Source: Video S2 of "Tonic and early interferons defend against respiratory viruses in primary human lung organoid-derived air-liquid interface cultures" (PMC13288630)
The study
The authors expand commercial primary human bronchial epithelial cells as organoids, then differentiate them on porous transwell inserts at an air-liquid interface into a bronchial epithelium (HBE) with ciliated, secretory, goblet and basal cells. They infect these cultures with common cold viruses and study infection and innate defences.

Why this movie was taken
It is one of three matching movies, one per virus (HRV16, HCoV-229E, HCoV-NL63). This one shows a live HBE culture 16 days after apical infection with human rhinovirus 16 at a multiplicity of infection of 0.01. It is a single panel of transmitted light with no fluorescent marker described, so the colours are not known to report anything. The methods describe high-speed video microscopy on a Leica DMIL of beads added to the apical surface; whether beads were added here is not stated. No clock, frame interval or scale bar is given; the time filmed is unknown.

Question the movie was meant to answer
What is the state of the cell layer and of ciliary movement at this time after infection?

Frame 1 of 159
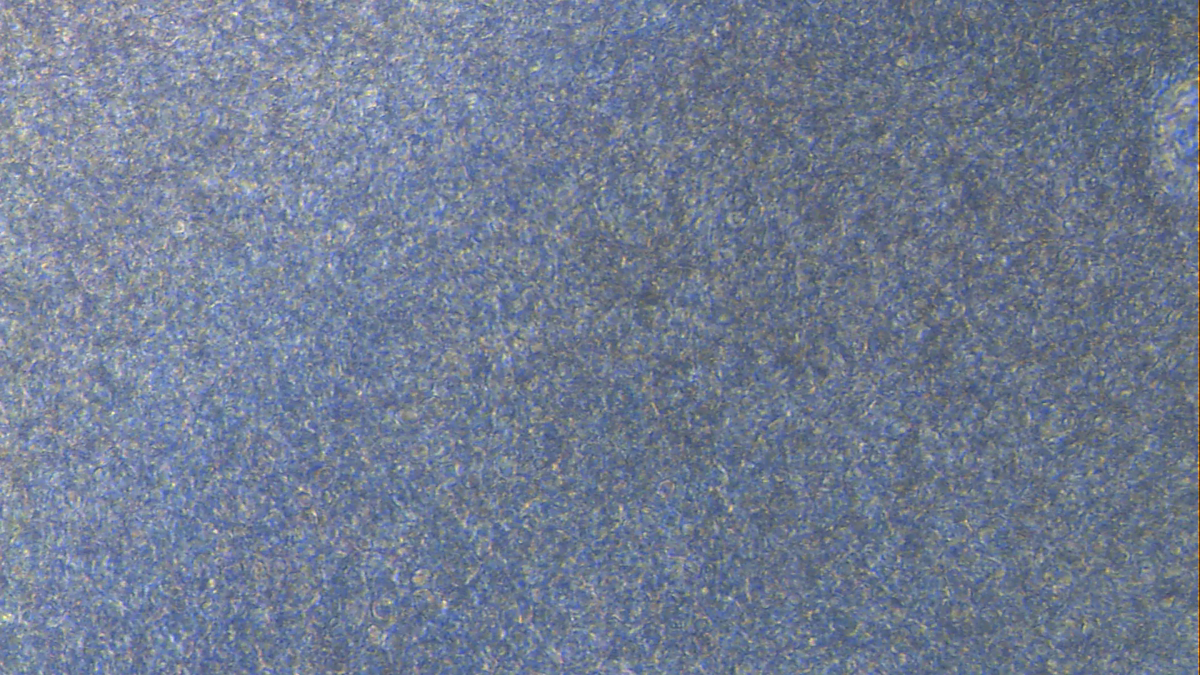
The bronchial epithelium still forms a broadly continuous layer 16 days after rhinovirus 16 was applied: a fine refractile mosaic runs across the field with no large break, although some of this grain may come from the porous insert, so small thinned areas could go unnoticed. In such a pseudostratified layer, basal cells anchor the sheet and replace losses, secretory and goblet cells supply mucins and defence proteins, and ciliated cells drive the surface fluid with dynein-powered cilia, usually beating at several to over ten cycles per second.

In other work, rhinovirus 16 enters through ICAM-1 and in differentiated cultures mainly infects scattered ciliated cells (PMC5418766), which may be extruded while interferon limits spread. At 0.01 infectious units per cell, few cells were infected first, so 16 days allowed for several replication rounds, clearance and basal-cell repair. A continuous layer fits limited damage or completed repair; without a label or an earlier time point, this frame cannot separate them, nor show whether virus persists.

One larger rounded body at the field's edge could be a mucus clump, shed cells, a bubble or a local bulge of the layer. Ciliary beating, the function being tested, can only be judged from the coming frames, as rapid local flicker or transport.

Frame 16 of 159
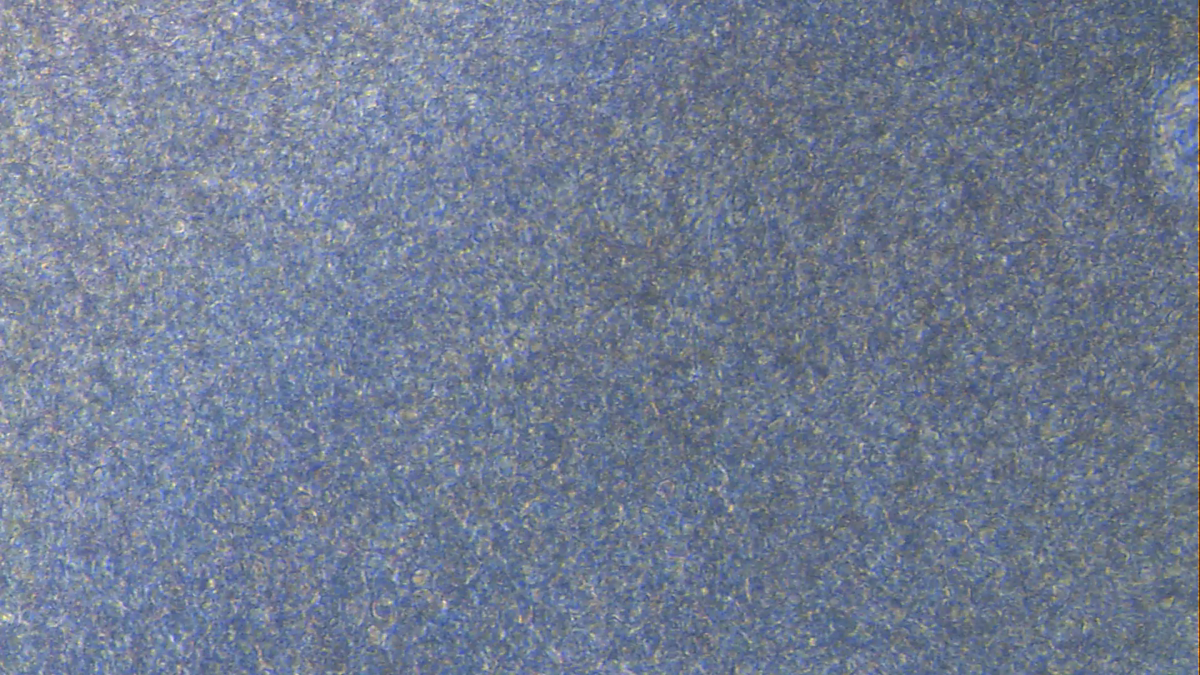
Ciliated cells are very probably beating in place at scattered spots in the layer: small patches, no larger than part of a cell surface, brighten and darken in a steady rhythm of roughly three to four frames per cycle, while fixed grains and ring-like outlines stay put around them. Cilia sweeping through the light path alternately scatter and pass light, and dynein-driven bending repeats at a regular rate, which random camera noise would not. The rhythm differs from patch to patch, as expected of cells beating independently; vibration or lamp flicker would give the whole field one rhythm. Without a frame interval the rate cannot be turned into cycles per second.

A second, much slower change runs on top of this. About ten larger, blurred bodies, several of them gathered along one side of the field, creep in a common direction over the stationary texture. They are probably out-of-focus material in the surface fluid, such as shed cells or mucus. The rounded body at the edge does not move, which favours something attached or a bulge of the layer.

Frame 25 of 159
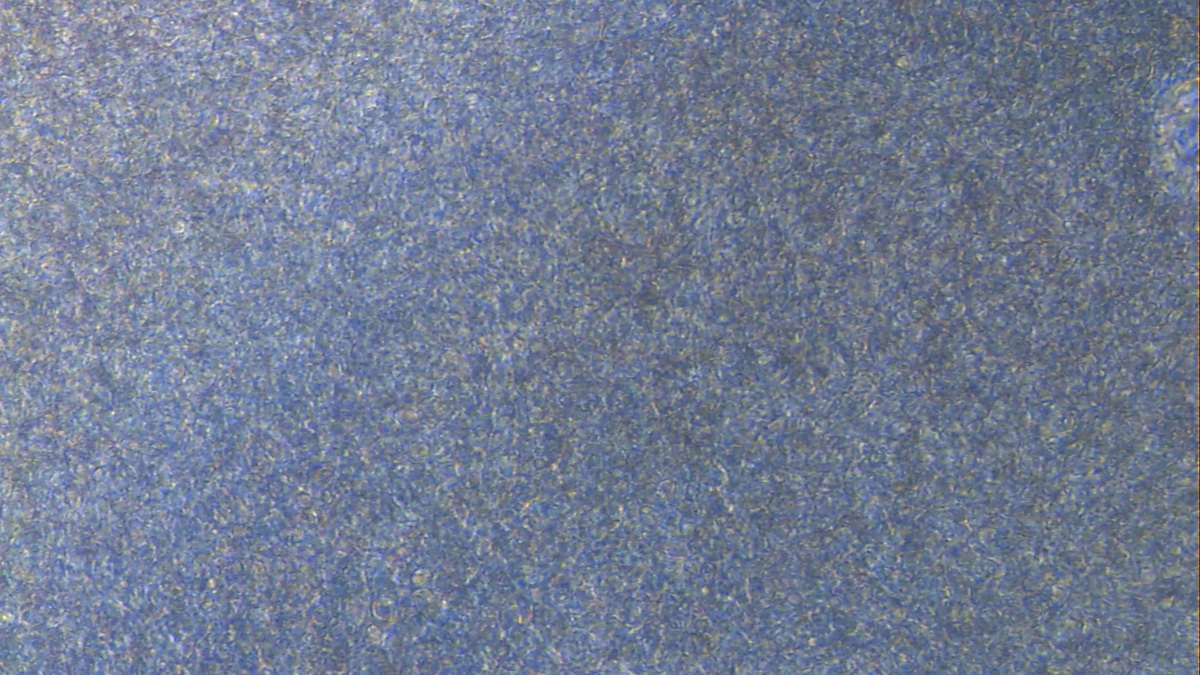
Scattered ciliated cells keep up their rhythm over this interval while the layer beneath stays in place. The same small spots as before lighten and darken within three to four frames, well above the flicker elsewhere, so the motion belongs to particular sites rather than to the recording as a whole. Bright grains, a short rod-like mark and a curved outline in the middle of the sheet all keep their places, as expected of cells held by junctions and anchored to the insert. Extrusion or repair could still be under way, since both usually take minutes to hours and the time filmed is unknown.

The blurred bodies go on creeping in their common direction, by only a small fraction of their own width in these frames. Slow carriage of this kind could come from cilia driving the surface fluid, or from passive drift of fluid across the culture. The rounded body at the edge does not take part.

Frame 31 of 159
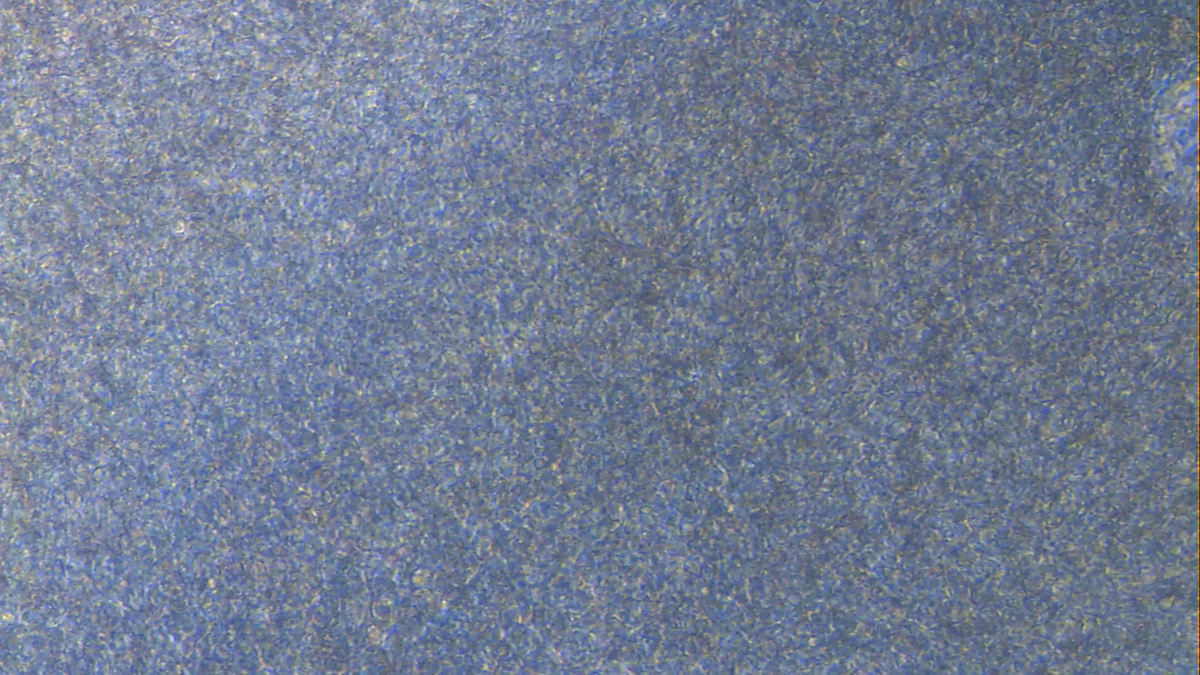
The epithelium shows no visible structural change over these six frames: the layer stays continuous and in place, and no gap opens. The small ring-like outline and the short curved mark in the more brightly lit part of the layer hold their positions, as does the rounded body at the edge.

Between these fixed points the beating sites pass through about two cycles, which is too few to establish a rhythm from this stretch alone but matches the one seen earlier at the same places. Each stroke changes how the cilia scatter light without moving the cell body, so a beating cell can flicker while its outline stays still. A broader change in fine texture in the last frame appears everywhere at once and comes from video compression, not from the cells. If the frame interval is longer than half a beat, the true beat could also be faster than the rhythm recorded. The blurred bodies move too little in six frames to add anything.

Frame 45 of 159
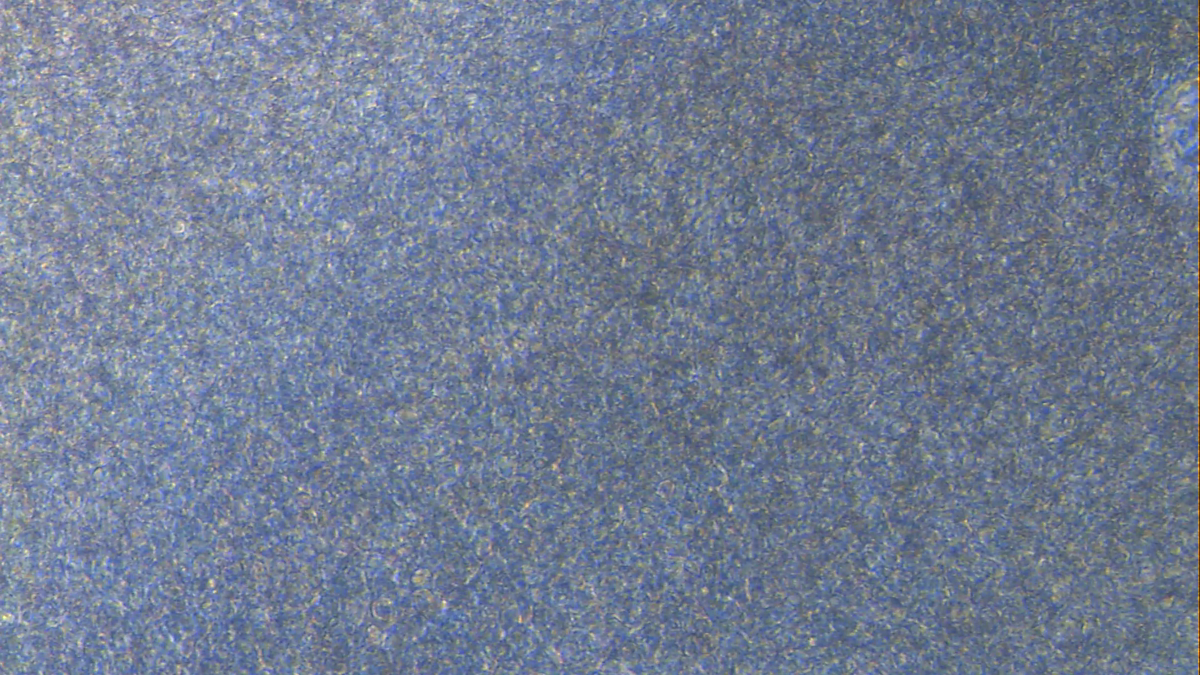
The scattered ciliated cells go on beating over these fourteen frames, long enough for about four cycles, and each site keeps its own rate. This steadiness is what dynein-driven beating looks like: the motors on opposite sides of the axoneme take turns, so a cilium repeats its stroke without any outside trigger. The layer itself holds its place, with the short rod-like mark, the curved outline and the bright grains in the middle of the sheet all fixed.

Darker, roughly cell-sized patches in this region persist at the same sites. They are probably lasting differences between cells, perhaps in height, apical shape or stored mucin, rather than effects of ciliary strokes.

Elsewhere, one of the larger blurred bodies slides a bright fleck past a grain that does not move. Something is therefore travelling over or under the cells rather than the cells migrating. The rounded body at the edge remains in place.

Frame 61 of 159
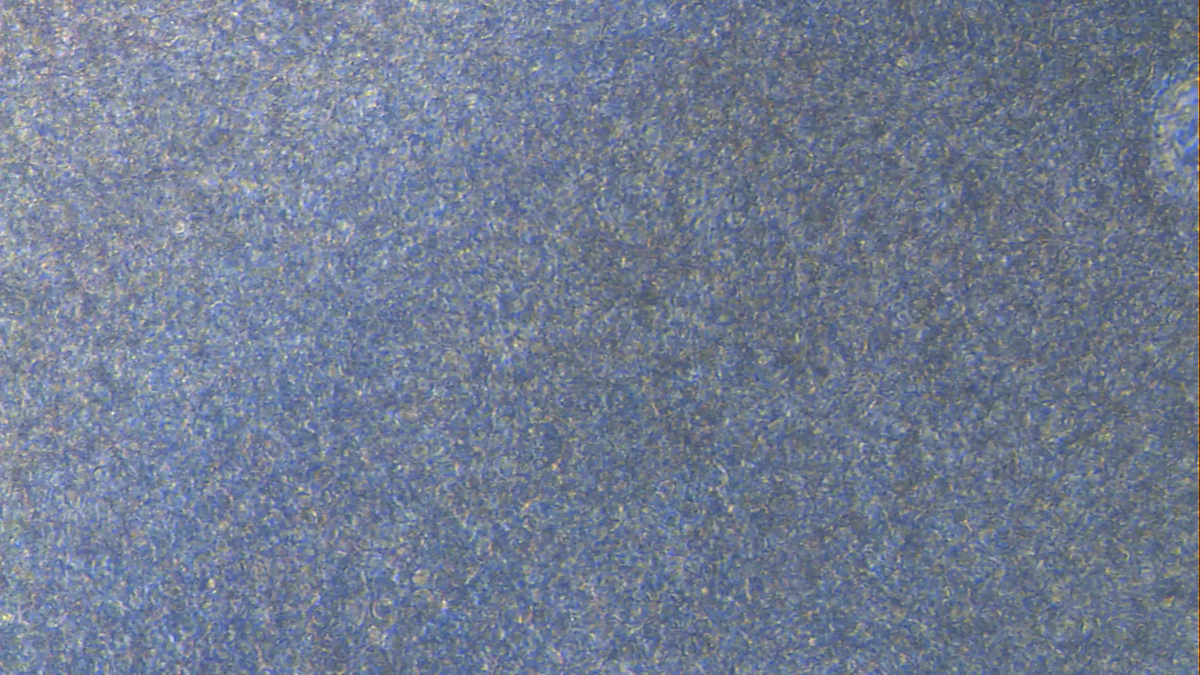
The epithelium keeps its structure over these sixteen frames while its beating sites run through about five cycles. In the more brightly lit part of the layer, the ring-like outline, the short curved mark and a small dark patch between them keep their positions, as does the larger body at the edge. The rhythmic spots lie between such landmarks, each a small fixed place with its own rate, and neighbouring sites often differ in rate, as expected when each ciliated cell runs its own beat.

The steadiness of the small bright structures suggests they lie within cells, are fixed to them, or are held in immobile mucus. They therefore make poor tracers of flow. The blurred larger bodies are better ones: all those that can be followed keep creeping the same way at a similar, slow speed. One shared drift over such distances fits a common movement of the overlying fluid or mucus more easily than separate currents from isolated ciliated cells.

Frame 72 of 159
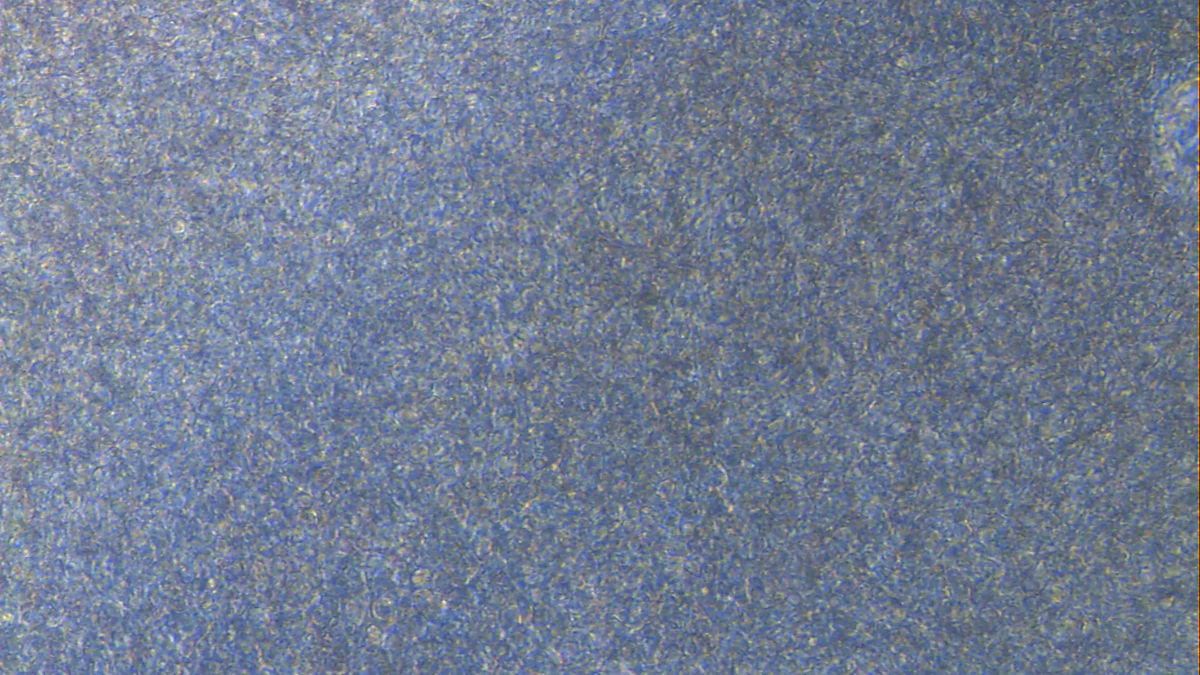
Ciliated cells continue to beat at scattered sites, completing about three cycles in these eleven frames, while the layer between them shows no structural change. In the more brightly lit part, the ring-like outline, the small dark patch and scattered bright grains all keep their places, as does the body at the edge.

The contrast between active spots and their still surroundings is informative. Ciliated cells are usually interspersed with secretory and goblet cells, so beating should appear as active patches beside inactive ones, and that is the pattern here. The still areas may hold non-ciliated cells, ciliated cells that are not beating, or beating too weak or out of focus to survive compression. With no uninfected culture to compare, the sparseness cannot be attributed to rhinovirus.

The blurred bodies creep on in the same direction, so some material is moving over or under the layer, though slowly.

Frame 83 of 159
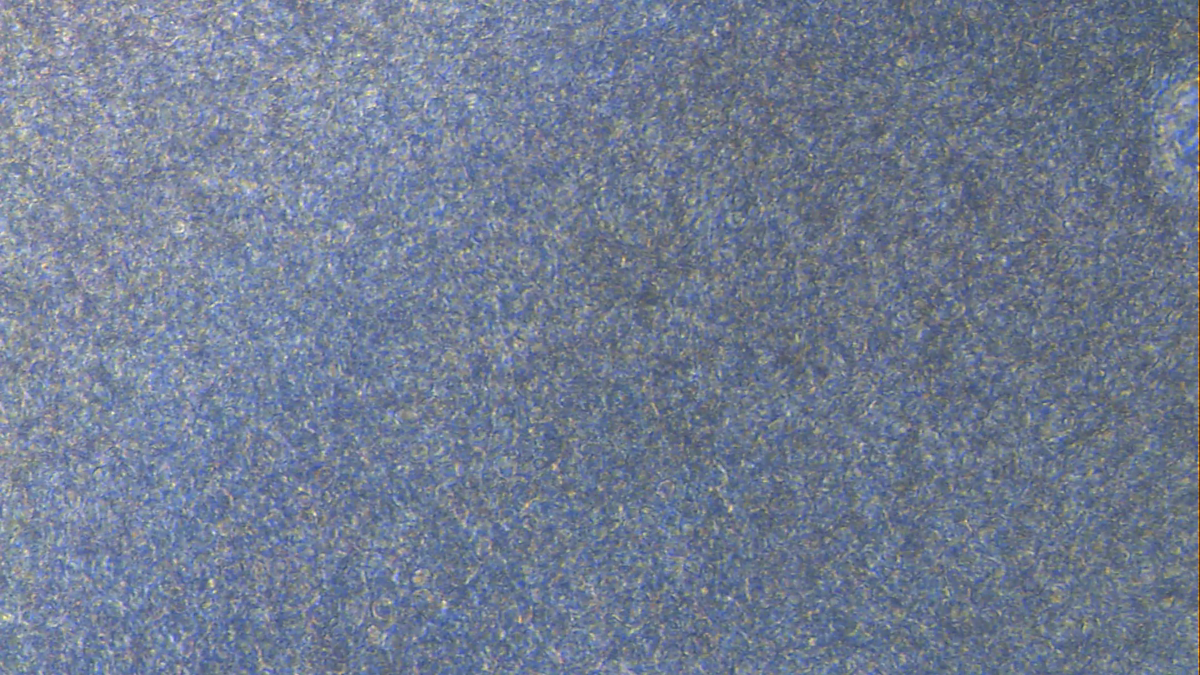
The epithelium shows two kinds of motion over a stable layer. Scattered ciliated sites beat through about three cycles: at one of the clearest, a short bright streak lengthens and fades and returns to nearly the same form every three frames or so. The small ring-like outlines, the bright grains beside them and the darker patches in the middle of the layer do not move, so the stroke bends cilia at the surface without shifting the cell that carries them.

The fine texture also changes across the whole field at one moment partway through. That is an effect of video compression, and it differs from the beating, which is confined to separate small sites with their own timing.

The larger blurred bodies keep drifting together, slowly enough that they cross only a small part of their own width. The body at the edge remains fixed, so it is not part of the moving material. Ciliary motion is therefore present at this time, even though its full extent is not resolved.

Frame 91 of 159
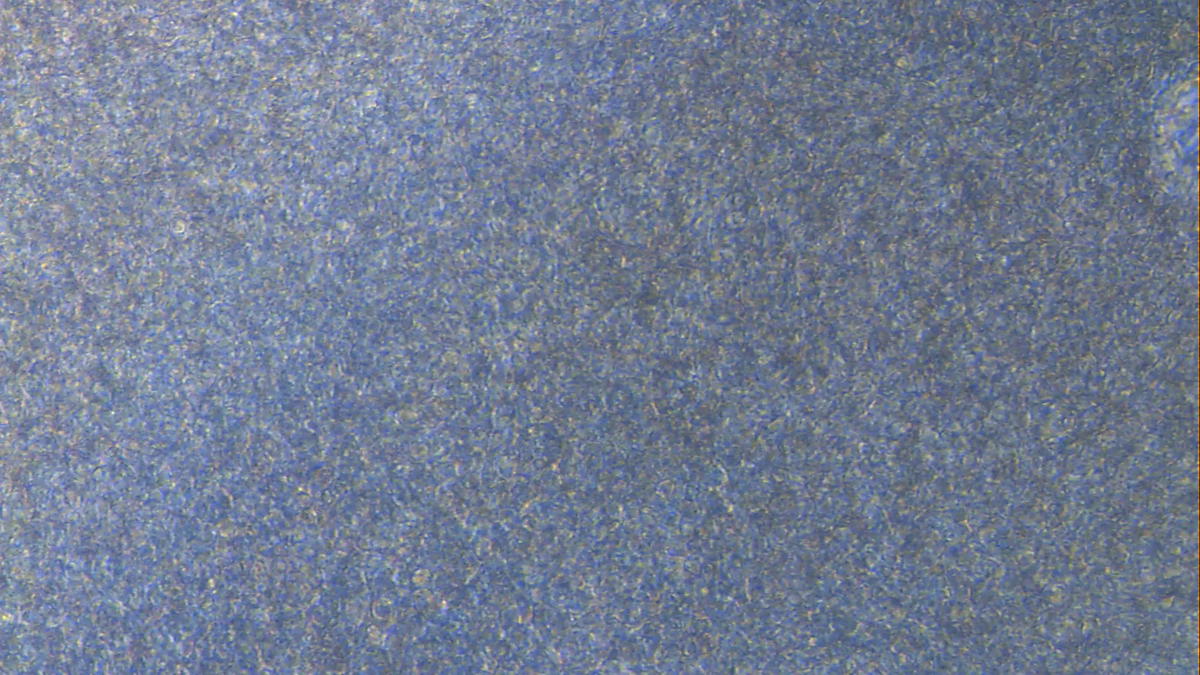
Ciliated cells beat on at the same scattered sites over these eight frames, through a little over two cycles, and the layer shows no structural change. In the middle of the layer, the short rod-like mark, the curved outline and the bright grains beside it stay in place, as does the body at the edge. The slight softening at the end affects the whole field at once and comes from compression.

The focal plane limits how much beating can be seen. Airway cilia are only about 6 to 7 micrometres long and sit on top of a tall cell layer. If the focus lies in the cell bodies or near the porous insert, many beating cilia would be blurred and only the strongest or best-placed would show. The number of visible sites is therefore a lower limit, not a count of ciliated cells. The drifting bodies are blurred too, which suggests that they lie in a different plane from the sharp texture.

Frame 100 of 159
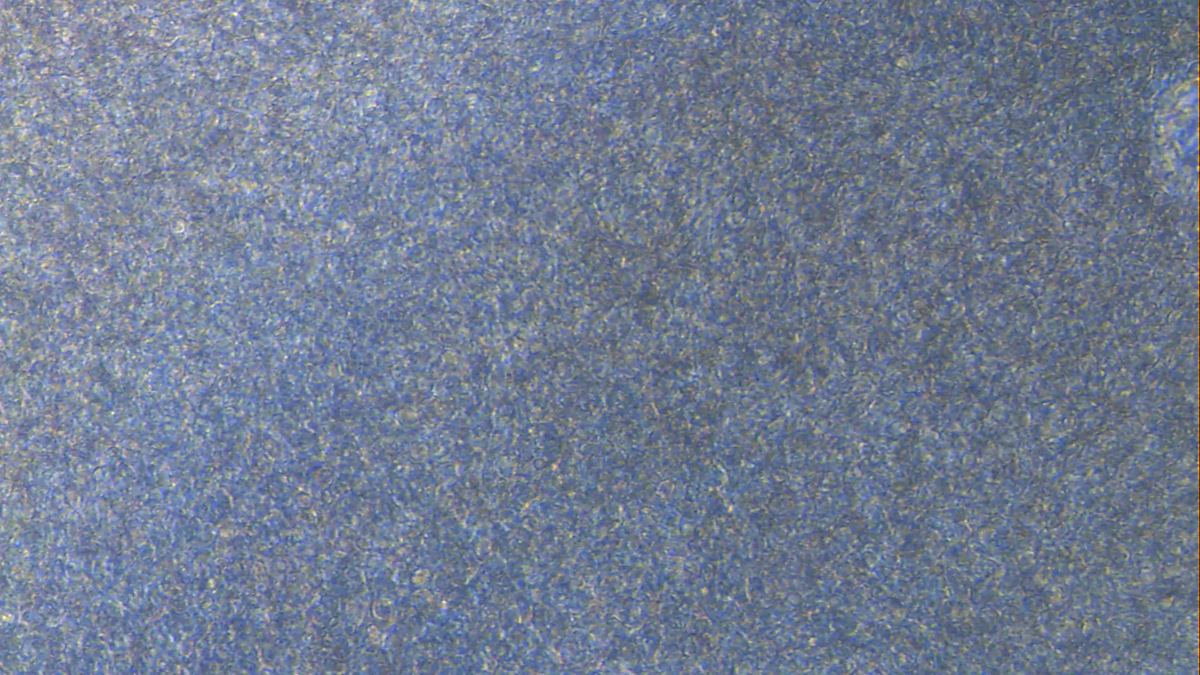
The scattered ciliated sites continue to beat, completing between two and three cycles over these nine frames, while the layer stays in place. In the middle of it, the bright grain, the dark patch beside it, the short rod-like mark and the curved outline keep their positions, as does the body at the edge. The larger blurred bodies keep creeping in their shared direction.

Most of the field still shows no rhythm, and loss of ciliated cells is only one possible reason. In other work, rhinovirus 16 lowered expression of FOXJ1, which drives motile ciliogenesis, and raised MUC5AC within three days, at higher doses than here (PMC7318795). Cilia also slow or stall under thick or dehydrated mucus, and cells that replace lost ones need days to weeks to grow motile cilia. An uneven spread of ciliated cells before infection, or beating that this recording does not resolve, would look the same. This unlabelled view cannot tell these apart.

